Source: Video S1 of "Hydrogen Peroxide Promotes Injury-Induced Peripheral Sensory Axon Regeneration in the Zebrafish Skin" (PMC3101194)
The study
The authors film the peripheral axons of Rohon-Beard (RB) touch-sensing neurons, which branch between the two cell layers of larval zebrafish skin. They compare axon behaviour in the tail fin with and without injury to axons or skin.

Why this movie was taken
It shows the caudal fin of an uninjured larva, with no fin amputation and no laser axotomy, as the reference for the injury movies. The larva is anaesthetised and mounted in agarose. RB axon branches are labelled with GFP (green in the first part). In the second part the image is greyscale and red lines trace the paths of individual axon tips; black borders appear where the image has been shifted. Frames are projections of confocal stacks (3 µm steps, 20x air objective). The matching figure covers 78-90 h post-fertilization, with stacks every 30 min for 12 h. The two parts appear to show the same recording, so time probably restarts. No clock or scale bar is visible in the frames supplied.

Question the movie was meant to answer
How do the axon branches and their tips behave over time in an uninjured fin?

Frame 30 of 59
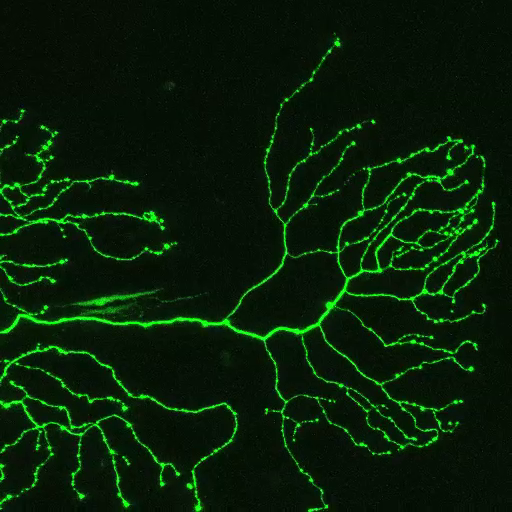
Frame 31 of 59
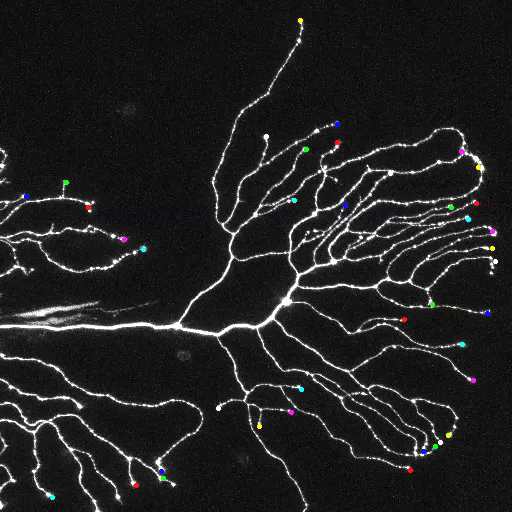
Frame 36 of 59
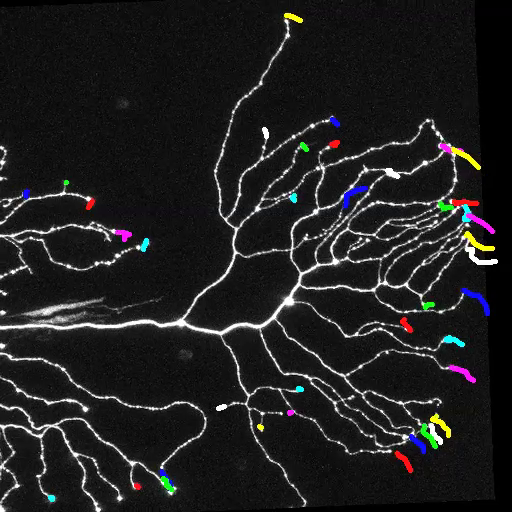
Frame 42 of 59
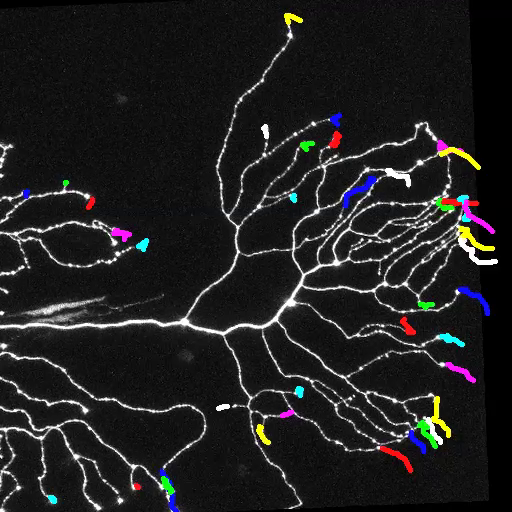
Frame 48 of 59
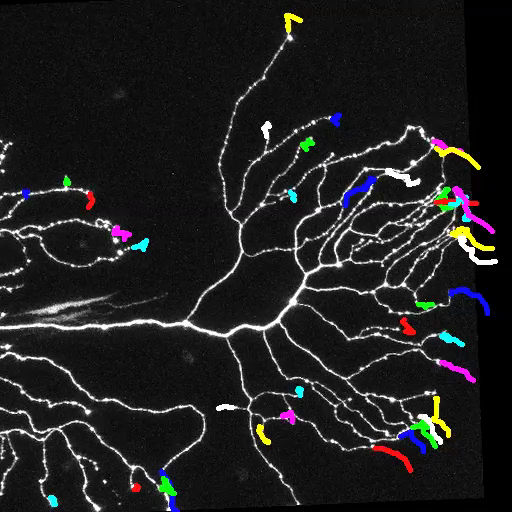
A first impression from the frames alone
Long dorsal-margin branch persists after a process lined up with it breaks down. Early frames suggest two processes crossing. The fine bridge from the more proximal branch runs almost straight into the long dorsal-margin branch, and the rising branch runs on into the short dorsal terminal. By frames 28-30 (repeated at 52-54) the short terminal is gone and the near half of the bridge is reduced to faint beads. The long branch stays continuous and now appears to arise only from the rising branch. If the bridge had been its real parent, the long branch would be severed and should later degenerate. Three readings remain: the long branch always belonged to the rising branch and the bridge only ended on it; the long branch is severed but still in the lag before Wallerian degeneration; or the two axons have joined. The first is simplest, because the long branch is nearly as bright as the rising one. The notes call the bridge a twig without testing which process is the parent.

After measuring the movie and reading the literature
A crossing touch-neuron branch breaks; its neighbour survives
In one uninjured fish fin, a thin touch-neuron branch broke mid-length and the piece beyond the break crumbled within about an hour and a half while the long branch it had lined up with stayed whole, so that long branch was most likely fed from elsewhere.

The finding concerns one crossing in one uninjured tail fin. A fine bridge from a proximal branch meets a rising branch where a long branch leaves for the dorsal margin. When the bridge breaks, which was the long branch's parent? The decisive tests, z-stacks or two-colour labelling, are not available, and only two or three frames follow the break.

The event is real. After local registration, one spot near the middle of the bridge thins from frame 25 and is broken by frame 28 or 29. The half on its own root side persists. The half next to the crossing collapses to faint beads between frames 29 and 30, losing 81% of its signal. In the same interval a small spur on the far side of the crossing lost 96% and the bead beside the crossing 57%. The rising and long branches did not change (8.3 to 8.3; 9.8 to 10.3). The crossing point itself fell 16%.

This pattern bears on the three readings. If the bridge had fed the long branch, that branch would belong to the cut-off piece, yet the part just upstream had crumbled while the long branch stayed bright and joined to the rising branch. If the two had fused, the near half of the bridge should have been rescued through the crossing; it was not. The simplest account is that the bridge only touched or crossed the rising branch. Whether the spur was its end is inferred from timing; the spur had been shrinking for an hour and still looked joined to the crossing.

Laser-cut arbors are the yardstick. In Video S5 the severed arbor is intact at the start, partly beaded at half an hour, wholly beaded at one hour and nearly gone at two. The bridge's far piece fits this. A severed long branch still in its lag is unlikely but not excluded.

Two other processes were lost at the same site, a side twig and the original terminal. By eye each had a gap first, but the intensity profiles do not confirm it: a clear measured break precedes loss in 1 of 3. In five other movies I saw no clear spontaneous break, by eye only.

In the passages read, the paper describes this fin only as showing minimal growth and retraction; Figs 1 and 3 add nothing on the crossing. Its displayed tracing drops the lost terminal. The nearest opened paper reports severed skin axons clearing within three hours. This is a new case of a known kind: the first reader's preferred reading stands, with added evidence against fusion, while the cause of the break is untested.

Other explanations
1. Long branch severed but in the lag phase: about 6%. FOR: at most about 1-1.5 h elapses after the break, and S5 shows one of 2 cut pieces still intact at 0.5 h. AGAINST: the part of the bridge just upstream had already fragmented; the long branch is undimmed, continuous into the rising branch, and its end is still changing. The movie ends too early to exclude it.
2. Bridge and long branch fused at J: about 5%. FOR: the Fig 1C legend says the branches belong to a single axon, and contact lasted the whole movie. AGAINST: with fusion the J half should have been supplied from the rising branch and survived; it crumbled leaving beads along its course. A local death programme acting on attached twigs would weaken this argument.
3. The J half was a back-growing twig of the rising branch, lost while still attached: about 12%, a sub-case of rising-branch ownership. FOR: the gap opened mid-bridge; spur joined to J. AGAINST: loss in place, not drawing back to J.
4. Focus, bleaching or display artefact: about 2%. Structures within a few pixels are unchanged.

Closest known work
Nearest opened: PMC2805760 (by keyword), zebrafish trigeminal skin axons; severed distal parts degenerate and clear within three hours; 2 of 6 regenerating axons that re-entered denervated territory 'degenerated locally'. Same tissue kind and kinetics; differs in that injury came first. Left as new: only a break without deliberate injury, at a crossing, in one fin.
PMC3780720 (by keyword): lateral-line axons cut at 78 hpf; fragmentation about 3 h and clearance about 5 h, slightly slower than trigeminal arbors; says similar mechanisms regulate pruning and removal of damaged axons. Differs: laser cut, different nerve.
PMC9596160 (by keyword): wild-type RB axons lose 12-14% of new branches by retraction; sister branches repel. Differs: from 18 hpf, retraction.
PMC10110399 (by keyword): cites larval keratinocytes as clearing axon debris; its own work is in adults.
Not opened: Martin et al. 2010 on Wallerian degeneration and developmental pruning of zebrafish trigeminal axons (recalled, not found by search). From its title it may already cover this; a lead only.

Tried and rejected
Grey frames as a second sample: rejected, same recording. Focus loss or bleaching: rejected, adjacent branches unchanged. Recurrence of break-then-loss at this site: withdrawn as a finding, since the profiles support it for 1 of 3 losses. Frame 28 path minimum of 14 on the long branch: judged a landmark slip by eye, trace not re-run. P-side values compared only over frames 25-30 because the P landmark snapped to different points earlier. Severing of the long branch from its far end: the end remodels but shows a lengthening curl. Spontaneous breakage in other movies: 0 clear cases, by eye, S3 and S10 too dense.

